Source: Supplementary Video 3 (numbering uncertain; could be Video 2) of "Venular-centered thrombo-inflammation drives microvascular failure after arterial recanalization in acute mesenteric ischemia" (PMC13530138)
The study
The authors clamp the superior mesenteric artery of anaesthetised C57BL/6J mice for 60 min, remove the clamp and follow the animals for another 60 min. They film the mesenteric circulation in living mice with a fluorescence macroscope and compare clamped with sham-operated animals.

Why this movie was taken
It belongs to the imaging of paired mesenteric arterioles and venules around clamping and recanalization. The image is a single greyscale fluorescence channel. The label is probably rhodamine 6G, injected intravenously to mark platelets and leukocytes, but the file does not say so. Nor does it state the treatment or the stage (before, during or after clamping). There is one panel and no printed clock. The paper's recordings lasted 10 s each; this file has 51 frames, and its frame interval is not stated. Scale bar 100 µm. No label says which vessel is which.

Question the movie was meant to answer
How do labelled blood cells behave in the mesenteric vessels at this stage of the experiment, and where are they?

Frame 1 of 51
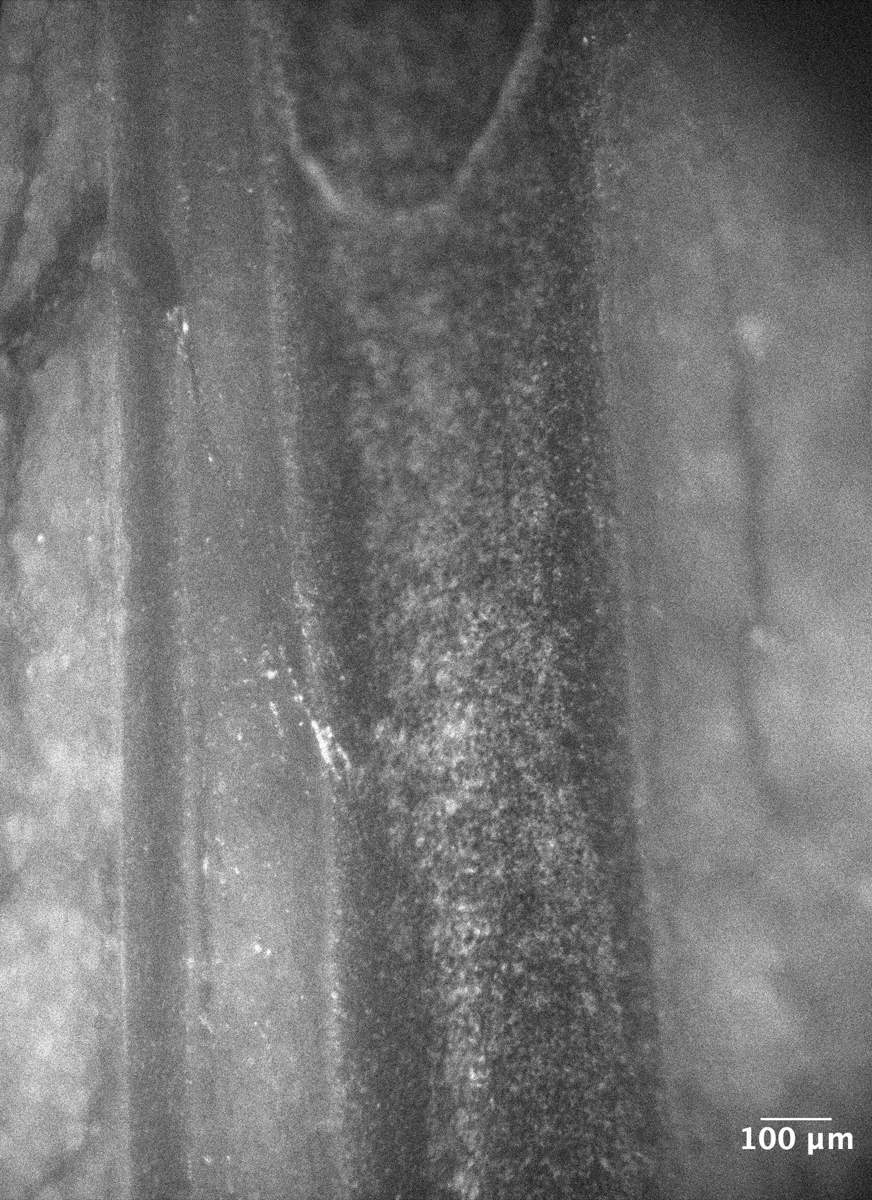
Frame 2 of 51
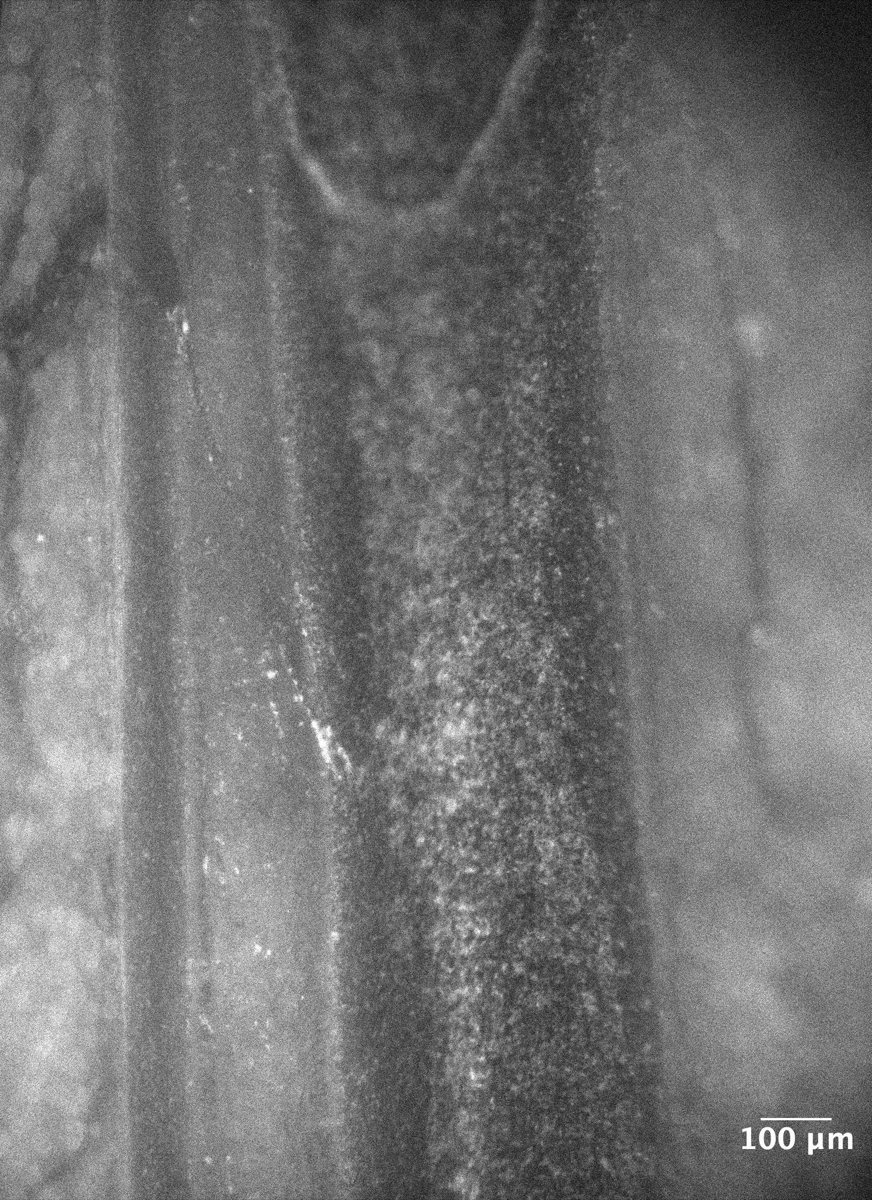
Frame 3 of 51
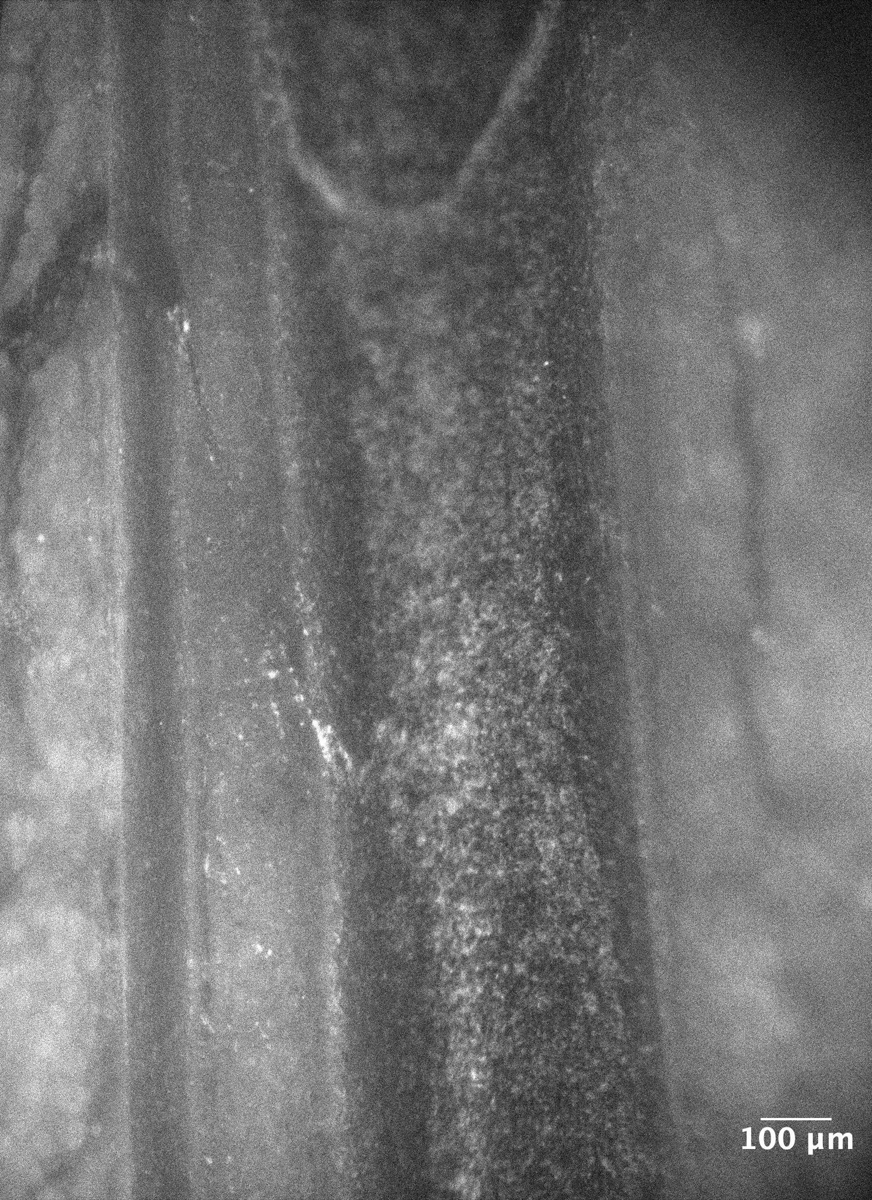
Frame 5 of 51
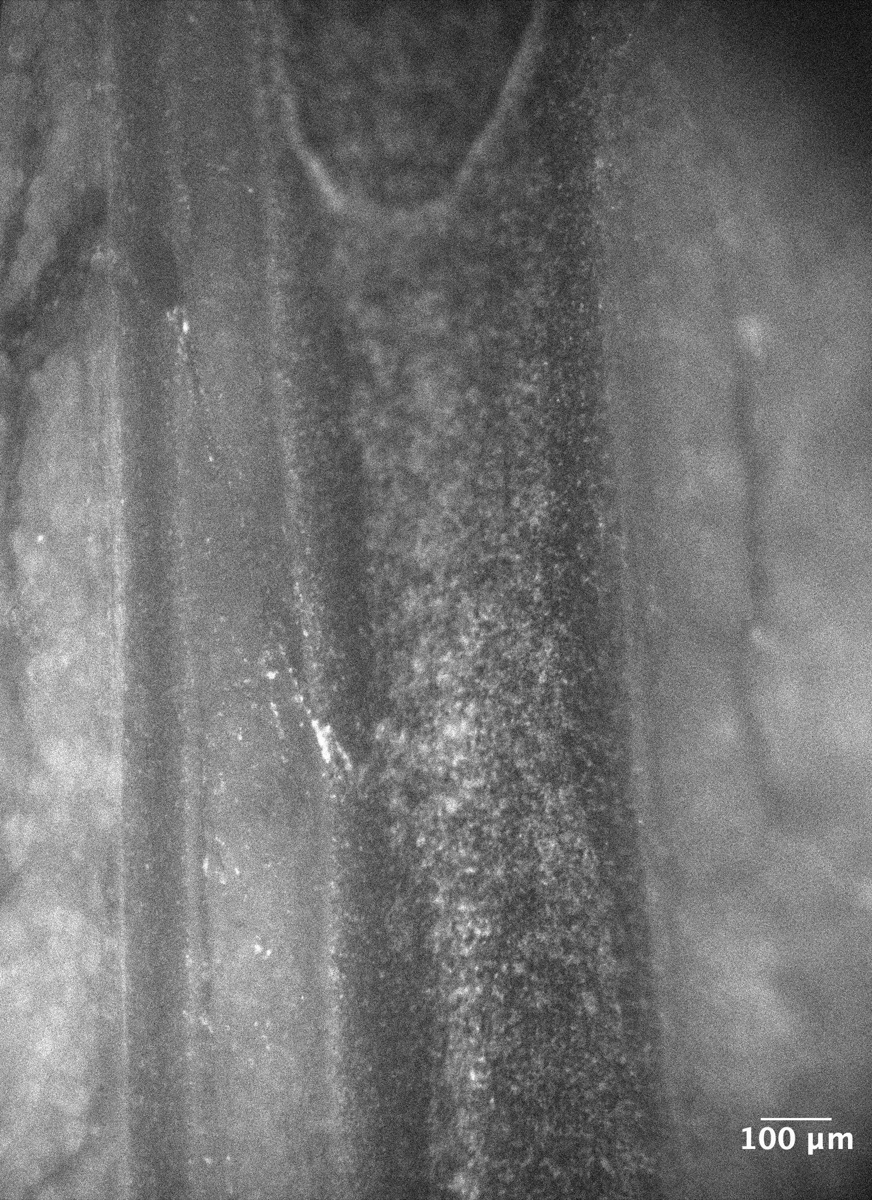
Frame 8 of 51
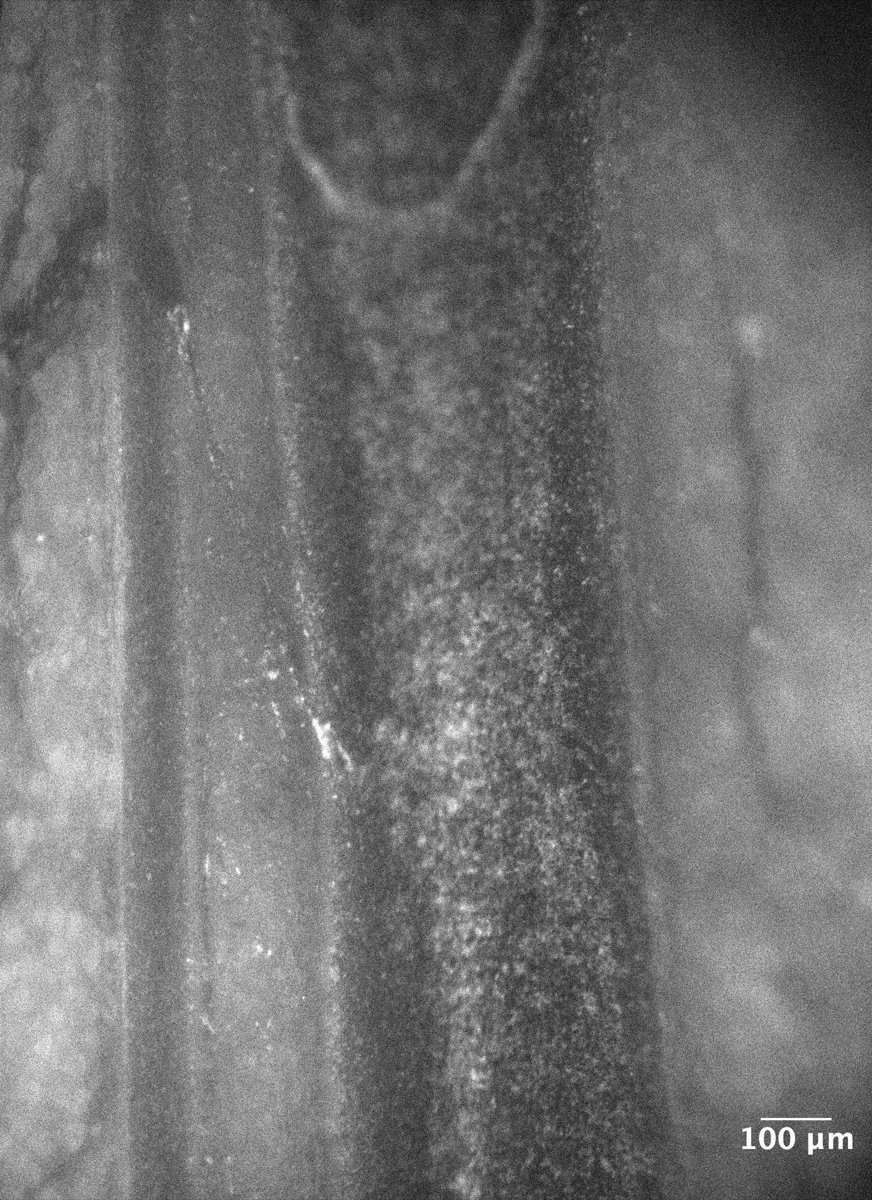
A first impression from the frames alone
Slow, one-way, stop-and-go cell travel in the narrow vessel while the vein only oscillates. Seen (notes): one labelled cell advances about 255 µm away from the crotch with pauses, another creeps about 50 µm and stops from about frame 43, and all move the same way regardless of the vein's phase. Known: leukocyte rolling is mainly a venular behaviour and arterioles usually support little of it. Inference: the cells roll on activated arteriolar endothelium under reduced shear. Alternatively the cells are simply suspended in very slow flow. Different speeds and an arrest in the same vessel favour wall interaction. The marker and vessel identity are not confirmed.

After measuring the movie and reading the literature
Two cells creep and pause in gut arteriole
In one recording, probably made while the gut's main artery was clamped, two labelled cells creep down a small artery, one pausing and one stopping, while fainter material in the same vessel moves several times faster and blood in the neighbouring vein mostly rocks back and forth; the paper already reports such cell rolling but not this comparison.

Leukocytes usually roll in venules, so cells creeping along an arteriole below a clamped artery deserve a check. The tests that would settle it, inert tracers, depth, cell markers and P-selectin blockade, cannot be run on these files. Endothelial activation and reduced shear are therefore untested.

What is seen is sound but small. Two of two cells that could be followed through all 51 frames move down the narrow vessel on balance. A covers 254 µm and dwells at frames 31-36; B covers about 49 µm by frame 43, with small backward jitter, then stays put. No other automatic track exceeded the shuffled null. Tissue drift is half a pixel or less. The vein's granules rock with a period of about 10 frames but also drift up by 0.4 to 19 px, so 'only oscillates' is too strong. A shows no link to the vein's phase; B shows a weak one, so independence holds for one cell of two.

Do the cells touch the wall, or ride in slow blood? With both masked, faint texture in the same lumen moves down at about 20 px per frame, against no direction in the vein interior, and at a consistent speed during A's dwell and B's arrest. Uniformly slow flow is therefore unlikely. But A's average speed matches an estimate for a free cell beside the wall, and the stream was not detectable in the other movies' arterioles. Wall interaction is about 85% likely for B and about 70% for both.

The controls limit the claim. A slow cell also appears in the arteriole of one of two sham movies, moving down while the vein drifts up. This supports the vessel identities, but the movies do not show that clamping is needed. The clamped-then-reperfused movie shows none convincingly. There is one movie per condition.

By the supplement's order this is the SMAO ischaemic recording (inferred). The paper states that arteriolar rolling and adhesion rise during ischaemia, and Supplementary Figure 1A plots about 30 cells per field against a few in sham, though one sham count is 25. The main figures, including 4C, could not be viewed. I found no report of individual speeds, dwell, the faster stream or venous rocking.

Verdict: a real observation, probably wall interaction, already reported in the source paper. What is left as new is a description from one recording: two cells slower than their surroundings, beside a mainly rocking vein.

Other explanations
1. Suspended in uniformly slow flow: about 4%. For: flow is low. Against: stream at about 20 px/frame persists through A's dwell and B's arrest.
2. Free cells carried in the slow near-wall layer, no adhesion: about 15% for A, <5% for B. For: A's mean speed fits. Against: A's dwell under steady stream; B's slowness and arrest.
3. Cells above or below the vessel, in tissue or a lymphatic: about 4%. For: wide-field depth is unresolved. Against: tens of µm/s is too fast for crawling (established knowledge); paths follow the vessel axis.
4. The narrow vessel is a venule: about 5%. Against: narrower smooth-walled member of the pair, flow opposite to the wider vessel, same layout in sham movies. No marker.
5. Drift, focus or repeated frames: <2%.
Vein rocking: breathing or mechanical forcing is likely (inference, not tested) and is compatible with all of these.

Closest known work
Nearest: PMC13530138 (source, opened). Same vessels, label and phase; reports arteriolar rolling and adhesion in ischaemia and venous stasis. Left as new: only the speed traces of two cells, the faster stream beside them, and the rocking vein.
PMC3665258 (opened at search passages): platelets in mouse skinfold arterioles, rolling defined as <5% of the fastest platelet speed. By that rule B (about 3-4% of the stream speed) counts and A (about 18%) does not. Different bed, cell and trigger.
PMC7432940 (opened at search passages): leukocyte and platelet rolling after mouse intestinal ischaemia-reperfusion; passages did not mention arteriolar rolling.
PMC11526934 (opened at search passages): leukocyte adhesion in veins and slowed pial arteries after stroke; no arteriolar rolling in the passages.
PMC8401286, PMC3610295 (abstracts only): mesenteric venular adhesion; leukocyte-endothelium interactions after brain injury.

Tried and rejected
Common pulse of A and B: rho 0.21, p 0.53. Coupling of A or B to the stream: rho 0.11 and 0.16, p 0.51 and 0.40. Stream in other arterioles: not detected, sham t=-1.1 and 1.0, SMAO reperfusion t=-1.2, so the method has no arteriolar positive control; it did find net upward motion in the sham and reperfusion veins (slow-range t -7, -22, -13). Retrograde arteriolar flow, suggested by the U-shaped crotch: dropped, sham artery also runs down and vein up. Automatic track counts: no excess over null apart from A and B; unusable in sham ischaemic because of a field jump. Sham cell tracking failed after background subtraction and was only partly recovered. Eight literature searches: the only direct match for arteriolar rolling in mesenteric occlusion was the source paper; open-access titles and abstracts only.

